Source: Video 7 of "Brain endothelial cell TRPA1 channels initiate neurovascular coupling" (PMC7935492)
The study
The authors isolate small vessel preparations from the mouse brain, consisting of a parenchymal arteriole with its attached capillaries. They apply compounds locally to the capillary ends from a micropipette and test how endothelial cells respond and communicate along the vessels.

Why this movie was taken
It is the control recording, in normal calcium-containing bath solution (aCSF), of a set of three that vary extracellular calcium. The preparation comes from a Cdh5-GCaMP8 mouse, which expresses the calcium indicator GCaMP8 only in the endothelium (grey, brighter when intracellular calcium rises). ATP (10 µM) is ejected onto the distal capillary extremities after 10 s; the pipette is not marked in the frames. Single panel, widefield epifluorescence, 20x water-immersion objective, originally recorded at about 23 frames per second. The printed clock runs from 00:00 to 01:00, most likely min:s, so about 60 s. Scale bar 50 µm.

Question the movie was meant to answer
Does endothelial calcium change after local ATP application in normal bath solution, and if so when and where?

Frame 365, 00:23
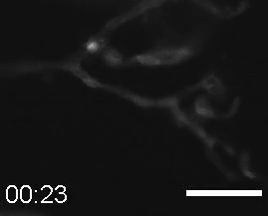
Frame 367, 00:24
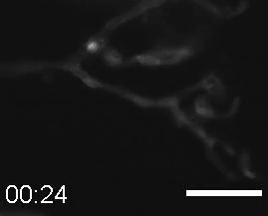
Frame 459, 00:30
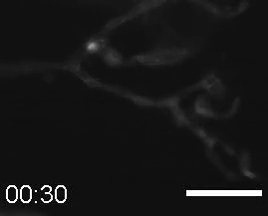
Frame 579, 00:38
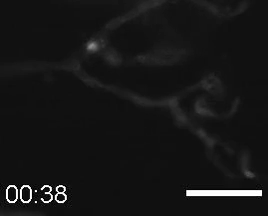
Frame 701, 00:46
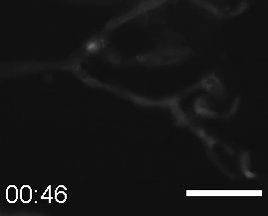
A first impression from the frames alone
One cell keeps pulsing for more than 25 s after ATP ends, with peaks that run down, while neighbours stay silent. The spot makes peaks near 29, 32, 37 and 42 s and a small one near 45 s, with a falling level between them, then returns to its brightness before ATP. The adjoining patch and upper branch do not pulse with it. Established knowledge allows IP3-receptor/SERCA cycles to give such pulses, but ATP should be diluted or degraded by then. The persistence in a single cell, apparently uncoupled from gap-junction neighbours, suggests (inference) a cell with higher receptor number, retained IP3 or autocrine ATP release.

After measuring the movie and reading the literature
One vessel-wall spot pulses after an ATP puff
After a brief puff of ATP, one small spot on a mouse brain capillary wall gave four clear calcium pulses and a faint fifth while nearby wall simply faded; similar isolated flashes appear in some of the authors' other movies, including two with the ATP receptors blocked, but their cause was not tested.

The cause of these pulses could not be tested: no movie adds a blocker, apyrase or a vehicle puff during them. What follows separates what is seen from what is inferred.

Seen. After ATP reaches this capillary network, calcium rises through the endothelium and most regions fade smoothly. One compact spot beyond the first fork falls part way, then makes four clear pulses at 29.1, 31.7, 36.7 and 42.4 s and a faint shoulder at 44.9 s, before returning to its starting brightness. Four of four late events detected in the movie are at this spot. Difference images brighten only there, the field does not move, and nothing is clipped during the pulses. The observation is confirmed.

Corrections. The upstrokes do not run down in order; the one at 42.4 s is the largest. Pulsing lasts about 16 s, ending about 27 s after the ATP label goes. Neighbours are not silent: the adjoining patch stays about fourfold above baseline until 32 s, without pulses.

Repeats. The same spot did not clearly pulse again: in the calcium-restored recording it shows only two bumps no larger than its baseline range, and in calcium-free bath nothing. Focal late events elsewhere are clear in three of the five other movies: Videos 3, 5 and 6. Events before the agonist occur in one of six movies, Video 3, all in its upstream part. The PPADS recording, where the evoked response is blocked, has two detected flashes, small and in another preparation than this spot. They show that a focal flash can occur with P2X blockade, not that these pulses do.

Inferred. I favour ordinary local endothelial calcium transients, promoted at one site by the ATP response (about 0.6). Store release with refilling entry is the usual mechanism but is untested here. Zero events before ATP in this recording, and the lack of a clear repeat, count against a free-running source; residual or autocrine ATP, including P2Y, stays open at about 0.2. Receptor number, retained IP3 and gap-junction uncoupling cannot be judged.

The paper publishes the movie, but the passages I read do not mention such pulses. Figure 5I is smooth, Figure 5B has small late bumps after AITC, and the kinetics supplement gives duration, rise and decay only. Repetitive InsP3-driven oscillations in brain endothelium are reviewed in PMC5979341, and capillary calcium events are counted in the same mouse line in PMC10441279. The most relevant paper, PMC8294755, could not be opened. What remains is one modest new example of a known kind.

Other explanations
1. Residual or autocrine ATP (Panx1 to P2X relay of the paper's model, or P2Y) re-triggers the spot: about 0.2. For: 0 events before ATP in this recording, and pulsing stops as the patch returns towards base. Against: neighbouring wall shows no matching pulse; 2 flashes in the PPADS movie, though from another preparation, so this does not exclude it here. Needed test: apyrase or PPADS added during the pulses; cannot be run.
2. A special cell with more receptors or retained IP3 (first reader): about 0.1. For: the spot responds strongly in both calcium-containing recordings. Against: no clear pulsing in the second. Receptor number and IP3 were not measured.
3. Focus, motion, lamp or compression: about 0.05. Against: checks. For: centroid shift up to 1 px at two pulses, and codec steps that could hide small responses in neighbours.
4. A damaged cell or non-endothelial blob: about 0.05. One widefield channel cannot settle it; Cdh5 expression argues for endothelium.
Gap-junction uncoupling is not testable: a small pulse failing to spread does not show it.

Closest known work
Nearest opened: PMC5979341, review: InsP3 release with store-operated entry gives repetitive calcium oscillations in brain endothelium, including acetylcholine-driven ones in mouse bEND5 cells. Same kind of event; differs in agonist and in being mainly cultured cells. PMC10441279 (opened): individual calcium events counted in brain capillaries of Cdh5-GCaMP8 mice in vivo and attributed to IP3 receptors. Same mouse line and cell type; no ATP puff. PMC6341391 (opened): events in intact rat artery endothelium mostly stay within one cell and only rarely spread. Same confinement; other vessel and stimulus. PMC6409003 (opened): cultured corneal endothelium (not vascular) oscillates during an ATP-linked wave, attributed to maintained ATP; supports rival 1. PMC8294755 (Longden 2021, IP3-receptor calcium signals in brain capillaries): not available, known by title only, and likely the closest. PMC6692577: abstract only. Left as new: one example of a few irregular pulses at one site after a local ATP puff in an isolated capillary preparation.

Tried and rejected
Drift, focus change, lamp flicker, saturation, duplicated frames and codec steps as the cause of the pulses. A regular oscillator: too few pulses and intervals of 2.5-5.7 s. Strict run-down of pulse size. A clear repeat at the same spot in Video 9; that spot had up to 4 saturated pixels at peak and noisier encoding, so small pulses could be missed there. Synchrony with the patch: detrended correlation 0.15. The slow rise at the top edge of Video 9 and at the tip of Video 7 were not pursued.

